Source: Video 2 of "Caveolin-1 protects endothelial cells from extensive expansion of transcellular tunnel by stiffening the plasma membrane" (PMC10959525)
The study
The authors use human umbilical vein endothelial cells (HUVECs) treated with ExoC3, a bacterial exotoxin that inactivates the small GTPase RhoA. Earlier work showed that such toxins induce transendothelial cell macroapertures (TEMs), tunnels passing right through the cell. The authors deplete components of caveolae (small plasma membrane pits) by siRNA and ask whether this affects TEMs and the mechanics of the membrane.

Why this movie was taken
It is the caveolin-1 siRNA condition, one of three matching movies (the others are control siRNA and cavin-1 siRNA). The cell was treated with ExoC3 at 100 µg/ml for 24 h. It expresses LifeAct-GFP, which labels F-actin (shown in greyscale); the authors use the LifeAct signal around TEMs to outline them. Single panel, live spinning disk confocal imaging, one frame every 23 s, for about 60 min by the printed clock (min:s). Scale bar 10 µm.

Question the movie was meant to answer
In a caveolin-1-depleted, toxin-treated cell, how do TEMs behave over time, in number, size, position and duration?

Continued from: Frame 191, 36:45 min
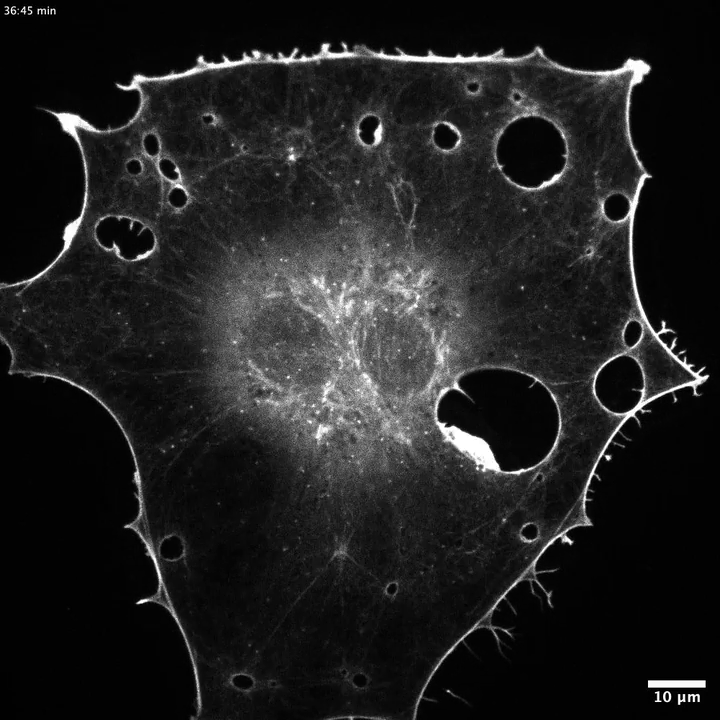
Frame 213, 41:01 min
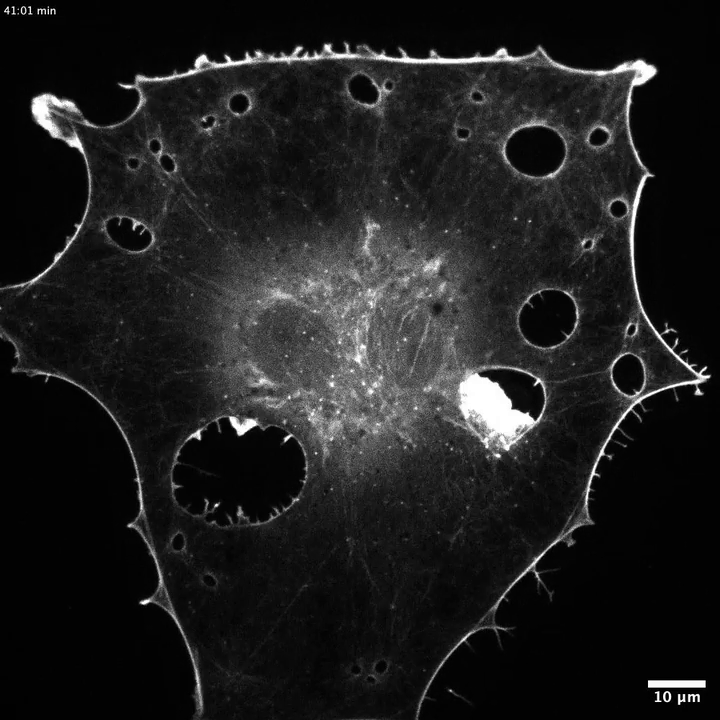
The cell ruptures its thinnest lamella again, producing one of its largest tunnels. Below the left nucleus, a region with about two thirds of the surrounding LifeAct is still intact at 39:28. At 39:51 it holds a dim, almost rimless TEM about 16 µm wide; by 40:14 this measures 21 by 19 µm and is fringed with inward spikes, then widens only slightly to 23 µm. The low F-actin beforehand suggests that local thinning, a weak cortex or both set where tunnels nucleate. By 41:01 a patch grows on its nucleus-facing rim, again fitting a loose bias toward the cell body. A second TEM, right of the nuclei, is dim and rimless at 39:28 and rimmed by 40:14, stalling near 10 µm.

The perinuclear TEM's sheet advances fastest from 39:28, though the tunnel was already narrowing, so tension relief from these openings could at most assist. The upper-right TEM shrinks from about 12 to 10 µm without a broad sheet. Several smaller tunnels open or seal. The looped cable left by a sealed tunnel fades, showing that rim actin also turns over, within minutes.

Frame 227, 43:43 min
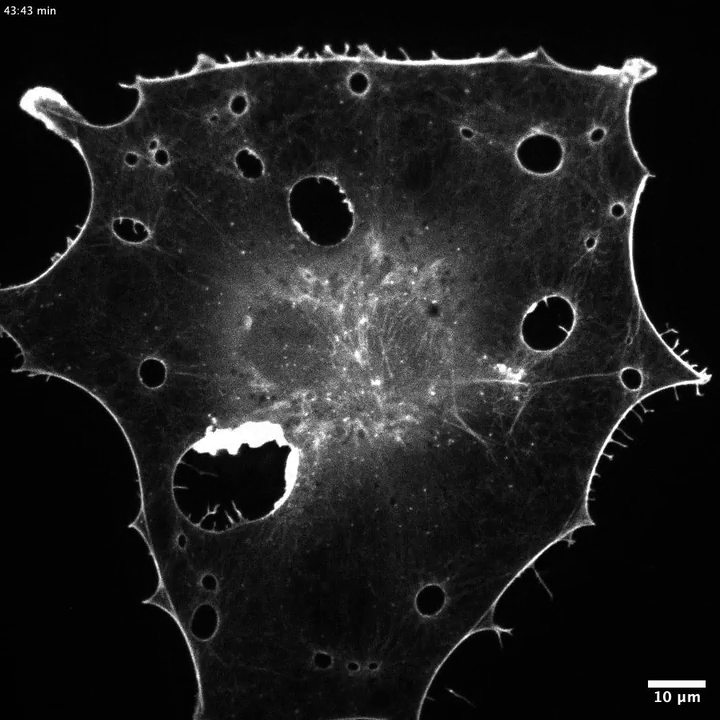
The cell finishes sealing its perinuclear TEM while new tunnels break through elsewhere. The F-actin sheet reaches the far rim between 41:47 and 42:10. It then disperses to a small cluster by 43:20, leaving curved rim cables and a straight one aligned with a fibre toward the right margin. This again shows dense sheet actin turning over faster than rim actin, and the straight cable possibly carries residual tension.

The large TEM below the left nucleus starts the same process. Its nucleus-facing patch spreads into a sheet, and a second starts at its lower right by 41:47 and extends up that side, while the spiked rim opposite stays nearly fixed.

Six TEMs open. The largest, above the nuclei, is dim and rimless at 42:34 and about 7 µm wide. It is rimmed near 11 µm by 43:20, when patches follow on opposite sides, so there is no nucleus-facing bias here.

Several peripheral TEMs shrink without broad sheets, the upper-right one from about 10 to 8 µm, consistent with line tension.

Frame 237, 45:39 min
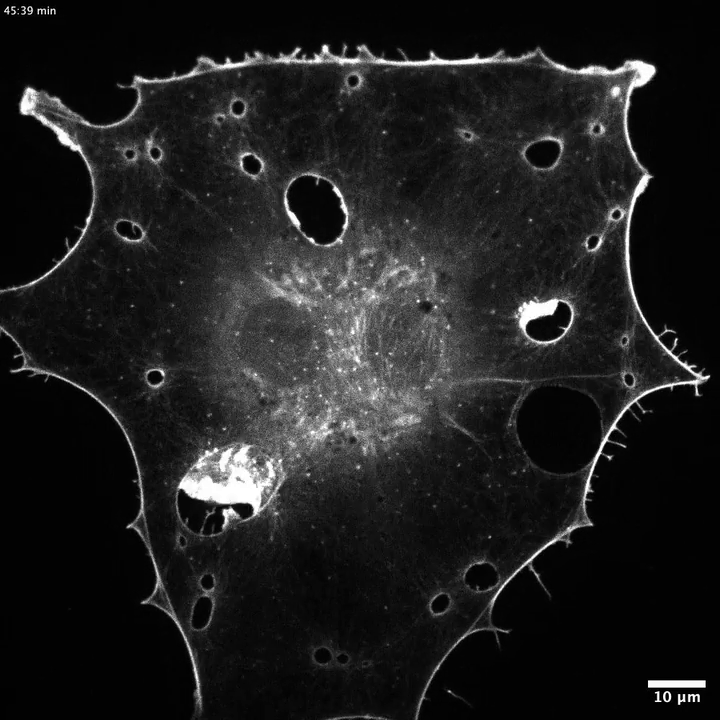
The cell ruptures again beside the perinuclear TEM it sealed about 3.5 min earlier. The new tunnel, absent at 45:16, is already about 15 µm across at 45:39, with almost no LifeAct rim. It lies just below the leftover straight cable and just outside the curved one, so the cables may limit spread on those sides. Only about a third of it overlaps the old tunnel as it was in mid-life, so most of the rupture is in adjoining lamella, which carried about three quarters of the surrounding LifeAct beforehand; reclosed membrane is not necessarily the weak part. A roughly 6 µm TEM near the lower-right margin is dim at 44:53 and rimmed by 45:16.

Below the left nucleus, the two sheets merge and advance outward, reducing the opening from about 21 to 13 µm wide. Behind the front, dense F-actin breaks into streaks and puncta before closure is complete, while the old rim persists, again like lamellipodial turnover. A sheet also spreads from the upper left of the right-hand TEM.

In the upper-central TEM, opposing patches swell and withdraw in turn with almost no net narrowing, so closure probably requires sustained assembly. Peripheral TEMs keep shrinking without broad sheets, the upper-right one from about 8 to 6 µm.

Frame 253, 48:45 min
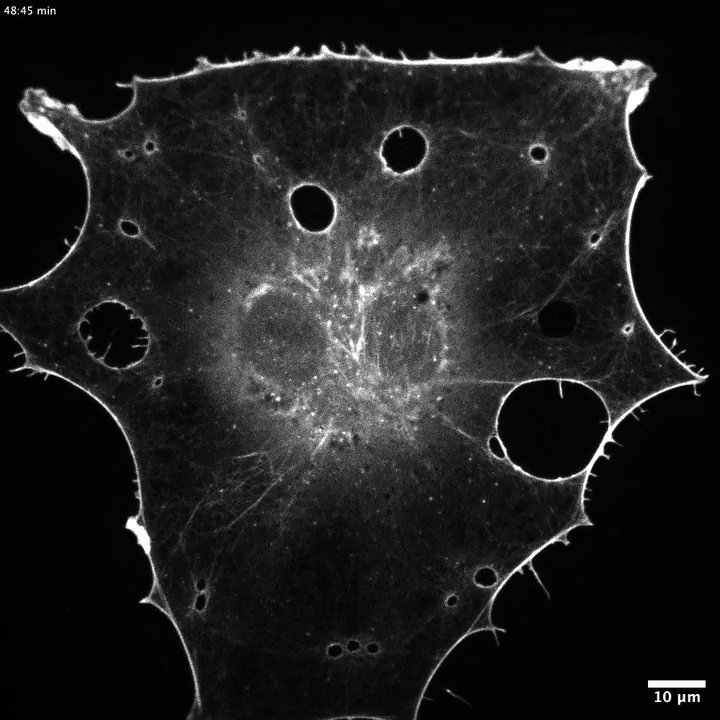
The cell seals two large TEMs and at once ruptures one of the repaired sites, so sealing does not restore a durable lamella. The sheet closes the right-hand TEM by 47:12. By 48:45 a dim, rimless 7 µm opening lies at the same site. LifeAct there was no lower than around it 47 s before, so F-actin level alone does not mark this site as weak; thinness remains a guess. Below the left nucleus, the opening dwindles to a point by 47:12 and is sealed by 47:36. Its dense F-actin breaks into puncta and is gone by 48:45, while the old rim becomes straighter fibres, possibly under tension.

The young perinuclear TEM gains a rim by 46:03 and slows near 18–19 µm wide. Its upper edge lies along the straight cable, as if held there. Its left edge reaches the line of the curved cable, which is no longer distinct and may have joined the rim. A small satellite tunnel, about 3–4 µm, has opened there by 46:03, and the thin bridge between them persists.

Two more TEMs open: one of about 8 µm, dim at the top at 46:49, and one of about 10 µm at left by 47:36, already fringed with spikes. The upper-central TEM rounds up and contracts to about 8 µm as its patches fade, so my inference that closure needs sustained sheet assembly was too strong; line tension may suffice here.

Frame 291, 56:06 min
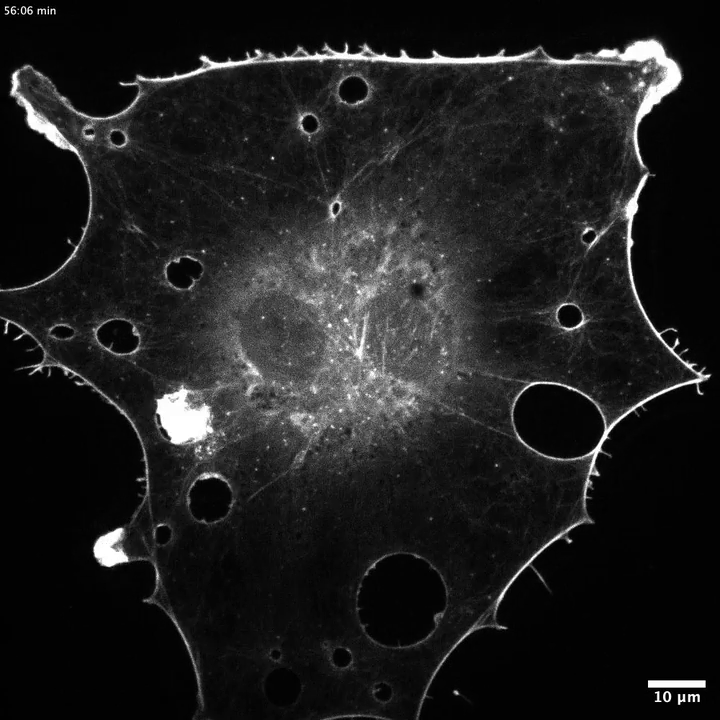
The cell keeps rupturing and repairing, and one tunnel shows that closure can wait for actin assembly to take hold. A TEM about 11 by 13 µm opens beside the left nucleus by 49:08 with only a faint rim and a few spikes; a patch appears on its nucleus-facing rim 23 s later, again after opening. The patch reshapes with little net closure until about 53:24; then a dense sheet fills most of the opening by 56:06. A similarly F-actin-rich lobe grows from the lower-left margin, so protrusive assembly, probably Arp2/3-driven, is not confined to tunnels.

The reopened right-hand TEM gains a rim and a patch near 11 µm by 49:55, but loses the patch and contracts evenly to 4.5 µm. The perinuclear TEM also shrinks without a sheet, from about 19 to 16 µm wide, so sheet-free closure is not limited to small tunnels. Line tension may drive it, but earlier work found TEM rim cables stiff and non-contractile, with closure by lamellipodium-like extensions (PMC5490010), so weak protrusion all round the rim is an alternative.

In the thin lower lamella, a dim, rimless 8 µm TEM at 54:57 is rimmed and about 16 µm wide by 56:06. Several smaller TEMs open, one still rimless.

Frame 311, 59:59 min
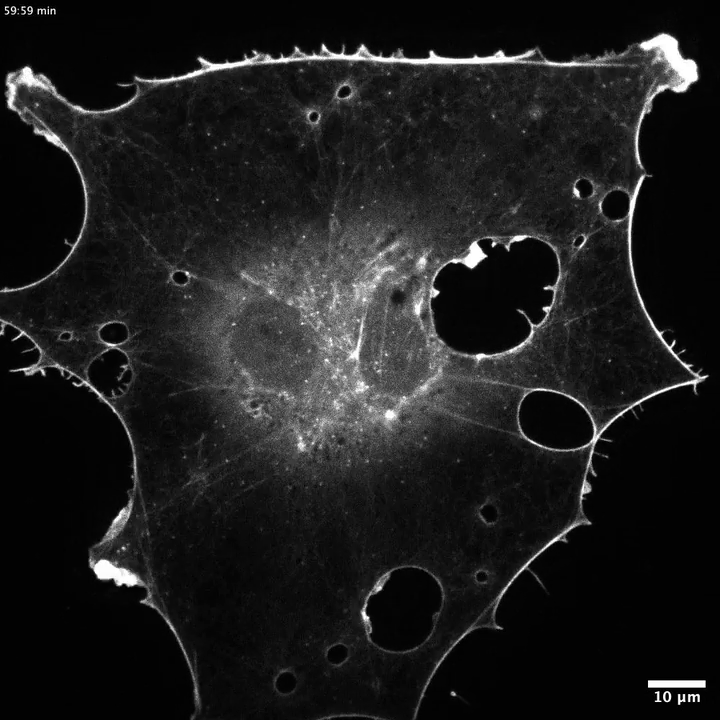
The cell ruptures once more into a very large tunnel while actin-driven and sheet-free closures proceed elsewhere. Beside the right nucleus, a patch of lamella framed by fibres carries less than half the surrounding LifeAct at 56:53, as at some earlier rupture sites. It is intact at 57:16; by 57:39 it holds a dim, rimless TEM about 12 µm wide, which reaches 17 µm at 58:03, when spikes appear, and slows near 22 µm as F-actin patches form. A dark inclusion over the nucleus shifts about 3 µm away from it, so the retreating edge probably displaces perinuclear cytoplasm.

The sheet beside the left nucleus breaks up by 57:16. Its lower neighbour then fills from the facing rim and seals in about 2 min, leaving fine fibres. The older perinuclear TEM contracts from 16 to 13 µm without a sheet, while the lower one narrows only slightly as patches grow and partly withdraw.

Several smaller TEMs open; the left one is almost rimless at 59:12 and spiked by 59:59. With about 16 tunnels remaining, against ten initially, repair does not end perforation over the hour; caveolin-1's contribution still requires the control.

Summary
With RhoA inactivated, this endothelial cell probably thins until its upper and lower membranes fuse, and it then cycles between rupture and repair for the whole hour. Tunnels open abruptly: the lower-lamella TEM appears already about 13 by 16 µm at 15:52 and slows near 19 by 24 µm, and the last perinuclear one is about 12 µm at 57:39 and 17 µm 23 s later. Many are dim and rimless when first seen and gain a LifeAct rim, often with inward spikes, within one or two frames. This order fits tension-driven dewetting that slows as tension falls, the rim resists, or both; earlier work makes line tension from a rim cable the main resistance (PMC5490010).

Closure takes minutes. F-actin-rich sheets, probably Arp2/3-driven as in earlier TEM work (PMC5490010), rebuild lamella in some tunnels (perinuclear TEM, sealed 42:10; below the left nucleus, 47:36). Others shrink evenly without a visible sheet, possibly by line tension. Neither mode is fixed: sheets can withdraw, and tunnels can continue shrinking afterwards. Repair never wins, because thin lamella keeps rupturing up to the last minutes.

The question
The movie answers this clearly for one cell. It cannot show an effect of caveolin-1 loss: the matching control and cavin-1 siRNA cells, one each, also open and seal tunnels repeatedly, so cycling itself is not specific to this condition. Visible openings number about 10 at 00:00, 14 at 14:19, 15 at 24:46, 25 at 43:43 and 16 at 59:59, with the smallest uncertain. They range from about 1 to 30 µm, and several new ones reach 20 µm or more. Most form in thin periphery, but some lie close to the nuclei (34:03, 39:51, 57:39). Large tunnels last roughly 8 min (below the left nucleus, 39:51–47:36; perinuclear, 34:03–42:10) to about 20 min (lower left, 08:30–29:01). Some durations are cut off by the start or end of the movie, and small tunnels were not all tracked.

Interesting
First, rupture sites are not random-looking. Several of the largest tunnels open where LifeAct was only about half to two thirds of its surroundings beforehand (15:52, 34:03, 39:51, 57:39), and one just-sealed site reopens (48:45). That reopened site was not low in LifeAct, however, and the 45:39 tunnel lies mostly beside, not within, the sealed one. Thin lamella or a weak cortex may set the sites. I am moderately sure of the low-actin association, less sure that repaired membrane is weak. Height mapping and comparison with randomised positions would test both.

Second, sheet-filled and sheet-free closure coexist in one cell, and tunnels can switch between them, as the right-hand TEM does after 49:55. Local Rac/Arp2/3 activity may decide. Even shrinkage of tunnels as large as 19 µm is unexpected if, as earlier work concluded, rim cables do not contract and closure is by lamellipodium-like extension (PMC5490010). The two modes are clear, but the molecules are a guess. Acute Arp2/3 inhibition with a Rac sensor should selectively stop sheet closure.

Third, rim F-actin outlasts sheet F-actin, leaving curved or straight cables after sealing (17:48, 43:43). These may be stable bundles that guide later edges, such as the one lying along a cable at 46:03. I am confident they persist, but not that they carry force: cutting intact TEM rims showed a stiff, inextensible cable rather than an elastic one under tension (PMC5490010). FRAP, myosin labelling and laser cutting of the leftover cables would test this.

